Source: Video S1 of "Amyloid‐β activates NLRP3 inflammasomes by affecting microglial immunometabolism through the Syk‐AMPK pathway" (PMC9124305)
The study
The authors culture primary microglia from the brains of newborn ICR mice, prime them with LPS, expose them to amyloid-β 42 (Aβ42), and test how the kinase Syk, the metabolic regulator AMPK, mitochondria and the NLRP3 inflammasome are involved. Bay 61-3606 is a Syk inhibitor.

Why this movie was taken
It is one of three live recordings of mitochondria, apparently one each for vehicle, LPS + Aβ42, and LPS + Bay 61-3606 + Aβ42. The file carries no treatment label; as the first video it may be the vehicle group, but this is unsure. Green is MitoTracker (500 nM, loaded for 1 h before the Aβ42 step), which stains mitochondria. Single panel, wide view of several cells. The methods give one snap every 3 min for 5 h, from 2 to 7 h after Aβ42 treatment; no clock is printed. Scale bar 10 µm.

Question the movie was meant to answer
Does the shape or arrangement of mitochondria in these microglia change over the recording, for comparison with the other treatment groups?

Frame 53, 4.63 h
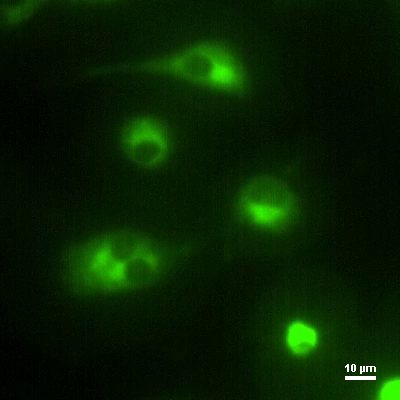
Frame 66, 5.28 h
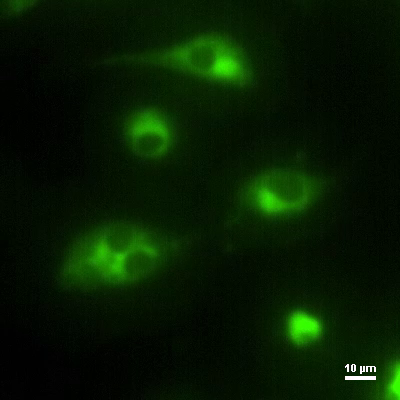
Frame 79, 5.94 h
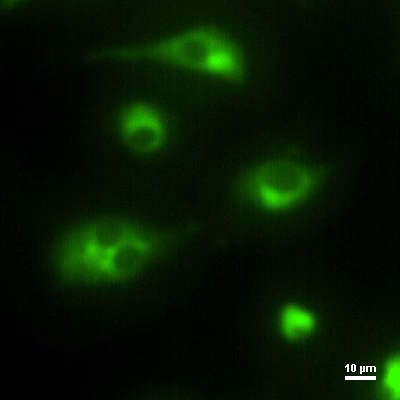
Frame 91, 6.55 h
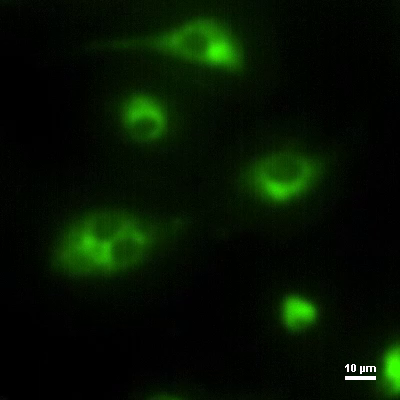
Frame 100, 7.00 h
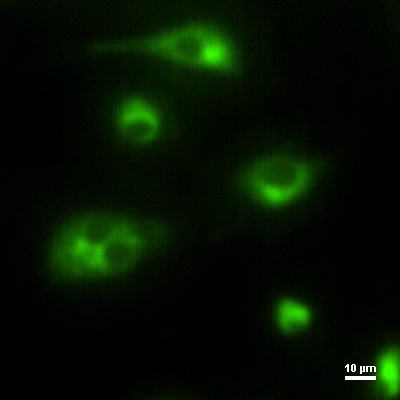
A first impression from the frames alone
A marked tip stays where the neighbour's tail ended, then slides into the large cell. Seen: from about 4.9 h the polarising cell trails a thin tail toward the large cell. At about 5.4 h the tail's end point becomes the tip of a strand running to the large cell. The tip then moves toward the large cell at roughly 0.3 um/min, slowing after 6 h, and ends in a broad faint lobe. Established: microglia can link by thin actin-based bridges, and phagocytes can bite off pieces of neighbours. Inference: this could be the large cell's own long process withdrawing, a broken bridge, or a piece of the neighbour's tail being pulled in (trogocytosis-like). The background does not mention cell-to-cell material exchange, which would also complicate dye-based mitochondrial readouts. I am confident of the direction but not of the owner.

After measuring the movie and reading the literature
Bright tip slides between two neighbouring microglia
In one pair of untreated mouse microglia, a bright spot at the end of one cell's tail slides along a thin strand into its larger neighbour, and a similar slide happened at the same place three hours earlier, but the film cannot show which cell the strand belongs to.

What cannot be tested comes first: both cells carry one dye, so the film cannot say whose strand or tip this is. At 0.32 µm per pixel and 3 min per frame, neither continuity nor uptake can be seen. Everything below concerns one cell pair and two slides.

The reader's observation is really there. With positions fixed to a nearly immobile spot in the gap, the neighbour grows a thin tail from about 4.7 h and a bright tip sits on its end, almost still, until 5.3 h. The tip's link to the neighbour then weakens and it moves to the large cell at 0.31 µm/min, slowing to 0.15 after 6 h, to end in a faint lobe. The nearby spot does not follow, so this is not drift. The neighbour's body shifts about 2 µm at that time; that this caused the release is untested.

A similar slide opens the film. In frames 1-14 a tip leaves the edge of the same neighbour, then round and without a tail, and goes to the same cell at 0.35 µm/min. A faint line lies on this path in frames 21-42, above all control axes between other cells; later it cannot be told from controls with confidence.

A further test went partly against my first reading. In the earlier slide the line stays behind the tip, so nothing broke; in the later one it fades over about half an hour. The large-cell side was already strong in frames 63-66, so there is no clean switch at the break. A bead moving along a lasting strand therefore fits the first slide, and a withdrawing process fits the second. A process of the large cell that touches the neighbour could give both, and is my best guess at about 45%. A scrap of the neighbour's tail could fit the later slide only.

The supplement's legend says this is the vehicle film, so neither LPS nor Aβ is needed in this pair. No slide was seen in the other two films, viewed by eye; the LPS + Aβ film has one lasting strand. The passages and figures examined treat the films only as evidence on mitochondrial fission.

Nearest in print is PMC8527836: microglia join by thin connections, also untreated, with mitochondria inside, and in vivo let go and retract. What remains is one unlabelled example of a known kind of behaviour. Interest is low.

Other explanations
1. A bead (mitochondrion or vesicle) moving along a strand that stays in place, about 20%. For: earlier slide leaves a line of 1.9-4.8 behind it. Against: later slide leaves about 1.0 or less by frame 80.
2. Piece of the neighbour's tail (retraction-fibre body, migrasome-like, or trogocytosis) drawn into the large cell, about 17%. For: tip sits on the tail's end at frames 59-67 and the link to the neighbour weakens as it leaves. Against: an earlier slide had no tail; uptake into the cell is not resolved.
3. Shared nanotube-like bridge that breaks, about 15%. For: links on both sides before the later slide. Against: no actin or membrane marker; continuity unresolvable at 0.32 µm/px and 3 min.
4. Drift, compression or halo artefact, about 3%. Against: neighbouring spot stays while the tip moves more than 14 µm. For: two bright halos give false ridges up to 1.28 elsewhere, so weak ridge values are not proof of a strand.

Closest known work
NEAREST: PMC8527836 (opened by passages). Mouse microglia form F-actin connections, already present in untreated cells; mitochondria lie inside them and are exchanged; in vivo, cells disconnect and retract processes after passing cargo, or shuffle cargo back to the soma when no neighbour is found. Same: microglia-to-microglia contact, a MitoTracker signal, inward movement. Left as new: only the detail of a tip at a neighbour's tail end sliding to the other cell, in one untreated pair, owner unknown.
PMC10195781 (opened by passages): about 40% of HMC3 microglia nanotube-linked in normal medium, mitochondria inside. Differs: human cell line.
PMC11473597 (opened by passages): migrasomes at retraction-fibre tips engulfed by neighbours, documented in L929 fibroblasts. Differs: cell type.
PMC13237313 (opened by passages): review, nanotubes by protrusion or dislodgement.
PMC5964317 (abstract only): microglial trogocytosis of presynaptic structures. Differs: neuronal target.

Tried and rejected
Claim that the contact broke twice: rejected, since the line stays behind the tip in the earlier slide. Claim that the link switches sides at the break: weakened by the tip-following test. Whole-field phase correlation: unreliable late in the movie, so the spot was used. Empty-background nulls: too lenient; axes between other pairs used. Fixed-line strand values after frame 73: uninformative, the tip has passed. Ownership by brightness: impossible, same dye. Searches for tail trogocytosis between microglia found no match. Owner, continuity and uptake could not be tested.

